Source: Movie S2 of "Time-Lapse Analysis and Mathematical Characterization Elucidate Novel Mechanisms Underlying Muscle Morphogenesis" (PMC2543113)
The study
The authors film living zebrafish embryos to ask how short muscle precursor cells in the somites give rise to long fast-twitch muscle fibres, and what the basement membrane protein laminin does in this.

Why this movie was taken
It appears to be part of the basic description of fast muscle cell behaviour, with no mutant or morpholino treatment mentioned. BODIPY-Ceramide, a fluorescent lipophilic dye, outlines all cells (white/grey). Red, orange, blue and green are colours added afterwards so that individual cells can be followed; they are not separate markers. Single panel, probably one confocal focal plane in side view, anterior left and dorsal top as in the related figure. Frame interval, total duration, exact stage and scale are not given for this file.

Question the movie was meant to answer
How do the shape and position of individual cells, and their contacts with neighbours, change over time?

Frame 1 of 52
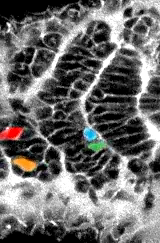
Zebrafish somites are blocks of mesoderm whose fast muscle precursors normally change from short cells into fibres spanning the segment, anchored at the boundaries in front and behind. Those boundaries become myotendinous junctions, where laminin and other matrix proteins engage receptors on the fibre ends. BODIPY-Ceramide outlines every cell and marks the matrix-containing clefts between somites, but it reports neither laminin nor muscle identity. The experiment asks how individual precursors lengthen, trade neighbours and gain a boundary attachment.

Segmentation here is already well established: continuous boundaries bend into chevrons pointing anteriorly. Elongation is uneven. In the posterior somite, many cells lie parallel to the body axis and nearly bridge the segment, whereas the somite in front mixes rounded, polygonal and partly elongated cells. Since anterior somites are older, this probably reflects different mediolateral depths in one optical section rather than age alone, and such a section can also make a long cell look short.

Two tracked neighbours sit at or near the posterior boundary of the middle somite, one rounded and the other short and tapered. In the next somite forward, a third cell is modestly elongated without evidently spanning its segment; the fourth is cut off by the field edge, so its full length is unknown.

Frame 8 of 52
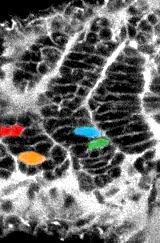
The initially rounded precursor at the posterior boundary of the middle somite is turning into a short spindle along the body axis. Its profile first enlarges while staying round, then stretches steadily until it is about twice its starting length and no wider than at the start. Its posterior end stays at the boundary while its front end pushes anteriorly between neighbours, even though the tissue drifts the other way, so growth is directed into the somite. It still falls well short of the anterior boundary.

Actin-driven protrusion and intercalation probably power this, with the posterior end perhaps held by matrix adhesion, but the dye shows neither. Its outlined area doubles, so part of the change may be the cell turning or moving into the optical plane.

Its tapered neighbour keeps contact with it and behaves differently: it stays short through frame 6, then its front steps forward at frame 7 for a gain of roughly a third to a half that persists to frame 8. Cells ventral to it also change appearance around then, so a small change of section may add to this step. The complete cell in the next somite forward lengthens only modestly. Elongation is therefore not synchronous, even between adjacent cells.

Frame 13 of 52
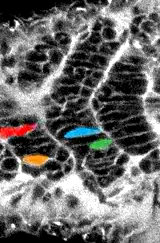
The spindle-shaped precursor in the middle somite now extends across most of its segment. Its front end advances anteriorly in small steps while its length barely changes, so its posterior end lags slightly off the boundary; late in the interval it stretches both ways, reaching back to the boundary and leaving only a narrow gap ahead. That suggests the posterior contact is not yet a rigid anchor. Protrusion at both ends, squeezing between aligned neighbours, would explain this, though tilting into the optical plane could contribute.

In the next somite forward, the cut-off cell sends a tapering posterior end toward its own posterior boundary, faster than the tissue drift. This suggests that elongation is not tied to one direction, although a shift of the whole cell cannot be excluded while its front is outside the field. The cell below it gains no net length: it stays close to its anterior boundary, slims slightly, and its posterior tip only briefly extends. The tapered precursor likewise stays short at the posterior boundary, so neighbours remain out of step.

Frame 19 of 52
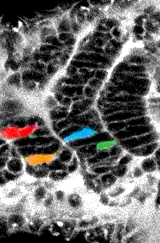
The spindle-shaped precursor in the middle somite reaches its anterior boundary but apparently gives up its posterior contact, so it is shifting forward rather than yet becoming a fibre anchored at both ends. Its rear still meets the posterior boundary through frame 17, then pulls back in a single step at frame 18, leaving a clear space of about a fifth of the segment; its front, which has wavered without much net gain, closes most of the remaining gap over the same last frames. Meanwhile the cell tilts and its length stays the same or falls slightly. This supports the idea that early boundary contacts are provisional. Front-end traction with release of a weakly adherent rear would explain it, although so sudden a loss could also mean that the posterior tip left the optical plane, and touching the boundary does not prove adhesion.

In the next somite forward, the complete cell elongates by roughly a fifth. Its front stays at the anterior boundary while its rear extends in small steps to a rounded cell that still separates it from the posterior boundary. The cut-off cell and the tapered precursor only fluctuate, without lasting gain.

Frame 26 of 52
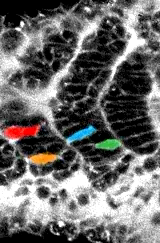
The spindle-shaped precursor keeps its front at the anterior boundary and does not regain posterior contact, so its shift forward is sustained over this interval rather than being a momentary release. It pivots about the held front, turning roughly ten degrees more oblique as its free rear swings dorsally, and becomes slightly shorter and slimmer. A front that stays in place while the tissue drifts fits a contact that is beginning to hold, although the dye does not show adhesion and the rear could lie out of plane.

The tapered precursor at the posterior boundary of the middle somite is still the laggard. It lengthens to a brief peak at frame 22, partly retracts, and ends about a fifth longer than at frame 19, but this only restores the length it had before its recent dip. Its posterior end stays at the boundary while its front probes beneath the rear of its spindle-shaped neighbour without a lasting advance.

In the next somite forward, the formerly cut-off cell drifts fully into view as a long cell with a small gap behind it, and its companion only fluctuates. Just across the anterior boundary from that companion, a large rounded cell vanishes at about frames 24 to 25, which suggests the optical section is shifting there and may exaggerate some length changes.

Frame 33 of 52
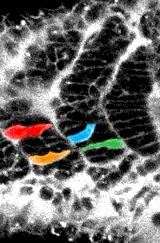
Three precursors now come to bridge, or nearly bridge, their segments, so elongation is ending in contact near both boundaries. The tapered precursor in the middle somite only fluctuates through frame 30, then abruptly lengthens by more than half over three frames: its rear stays at the posterior boundary while a thin front process slips between neighbours almost to the anterior boundary, and this reach persists. In the next somite forward, the formerly cut-off cell lengthens by about a third and closes most of its posterior gap more gradually. Its companion first recovers length it had briefly lost, then gains in a final jump as its rear squeezes past the dorsal side of the rounded cell and comes close to the boundary.

Protrusion and intercalation probably drive this, with boundary matrix then capturing the tips, though attachment is not visible. Cells ventral to the tapered precursor keep much the same appearance through its jump, which argues against a large focal shift there, although a thin process entering the plane could still exaggerate its speed.

The spindle-shaped precursor stays at its anterior boundary and shortens to its most compact form at about frame 31; its free rear then bends dorsally and re-extends without regaining the posterior boundary during these frames.

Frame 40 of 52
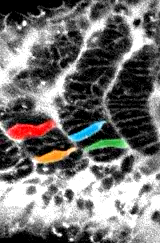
The spindle-shaped precursor in the middle somite is re-extending toward the posterior boundary it had left. Its front holds the anterior boundary while its bent rear first straightens, then pauses, and finally lengthens abruptly, for a net gain of roughly a quarter that leaves only a narrow gap. Release of a boundary can therefore be followed by a new attempt. The rear probably protrudes between neighbours, although a tilt back into the optical plane could add to the final jump.

In the next somite forward, the companion cell first withdraws its rear to a blunt end, then sends a thin process back over the dorsal side of the rounded cell, now apparently touching the posterior boundary. Its total length hardly changes, so the tip seems to be probing before it is held. The tapered precursor and the formerly cut-off cell keep bridging their segments as the tissue drifts, which fits stable boundary attachment but does not prove it.

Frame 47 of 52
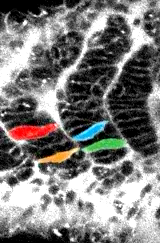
The tracked precursors have largely stopped lengthening, and the segment-spanning arrangement is being held rather than extended. In the next somite forward, the formerly cut-off cell loses its kink and straightens at nearly constant length. Its companion keeps its rear process over the rounded cell at or very near the posterior boundary while its front becomes more tapered near the anterior one. Because that process persists throughout the interval, it now looks more like a retained contact than the probing suggested earlier; the tissue has almost stopped drifting, however, so the contact is barely tested, and adhesion itself cannot be seen.

The tapered precursor still bridges the middle somite; its thin front part broadens, probably as cytoplasm fills the process, although tilt could contribute. Its front and the companion's rear end almost opposite each other across the same boundary, the arrangement expected at a future myotendinous junction.

The spindle-shaped precursor holds its straightened form but gains no further length, leaving a narrow posterior gap. Full spanning is therefore still not shown for this cell.

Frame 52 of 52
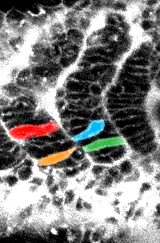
The movie ends with three tracked precursors still bridging, or nearly bridging, their segments, so this arrangement is being kept while the cell bodies remodel between the boundaries. In the somite in front, the companion cell keeps its length and its rear process over the rounded cell, though a narrow gap at the posterior boundary comes and goes, so that contact may still not be firm. Its front changes from a point to a blunt, broader end at the anterior boundary, mostly in the last two frames. Cytoplasm redistributing towards a settled contact would explain this, as would slight tilt. The formerly cut-off cell hardly changes, and the tapered precursor in the middle somite shows only small fluctuations.

The spindle-shaped precursor keeps its front at the anterior boundary, while its rear half broadens from about frame 49 and is bluntest and most swollen in the final frame, coming no nearer the posterior boundary. Its rear has probably stopped protruding and filled with cytoplasm, or partly retracted, though a slight tilt cannot be excluded. Fibre formation therefore remains asynchronous: this cell never shows lasting contact at both ends, and the rounded cell stays unelongated.

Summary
Zebrafish fast muscle precursors become fibres by lengthening along the body axis, probably through protrusion and intercalation, until their ends meet the matrix-rich boundaries of their somite. In this species slow fibre migration triggers fast cell elongation (PMC4852425); that trigger is not visible here. No frame interval is given, so times are frame numbers. At frame 1 the boundaries already form chevrons and three complete tracked cells are short; the fourth is cut off. By frame 13 the initially rounded precursor is a spindle crossing most of its segment. It loses visible posterior contact at frame 18 and reaches the anterior boundary by frame 19, re-extends by frame 40, and ends blunt and short of the posterior boundary. Its tapered neighbour makes one early step at frame 7, then shows no lasting gain until frame 30, and jumps nearly across the segment by frame 33. In the next somite forward, the formerly cut-off cell closes most of its posterior gap by frame 33, and its companion reaches or nearly reaches both boundaries by frame 40. From about frame 40 the cells mainly hold their spans. Elongation is therefore stepwise, asynchronous and partly reversible.

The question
The movie answers the question partly. Individual precursors change from short shapes to spindles or thin-ended long cells (frames 1, 13, 40), by advancing one end, the other, or both. The spindle-shaped cell also shifts forward within its somite (frames 13–26). Neighbours change as tips slip between cells: the tapered precursor extends beneath its former flank neighbour (frames 31–33), and the companion passes dorsal to a rounded cell (frames 31–40). Boundary contacts can be lost (frame 18) or largely kept (frames 40–52). One optical section cannot separate growth from tilt, the dye does not show adhesion, and four cells without a time scale cannot give rates or typical behaviour.

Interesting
First, the spindle-shaped precursor appears to give up its posterior contact at frame 18 and later reaches back. Early contacts may be weak and reversible. Confidence is low to moderate, since loss and return are both abrupt and its rear may have left the plane; mosaic membrane labelling in 3D with tagged integrin or paxillin would test this.

Second, the tapered precursor's front and then the companion's rear settle almost opposite each other across one boundary (frames 33–52, both close to it from about frame 39). Shared matrix, or tension from the first cell, might guide the second. Confidence is low with one pair; compare many pairs with chance, and ablate one partner.

Third, the companion starts with its posterior end slightly ventral but ends with it dorsal (frames 1, 40, 52), and the spindle-shaped cell also becomes oblique. Fibre angle may be set during elongation by boundary shape or by obstructing neighbours, such as the rounded cell. Confidence is moderate for the turn, low for the cause; measure 3D angles against the notochord, and ablate the rounded cell.

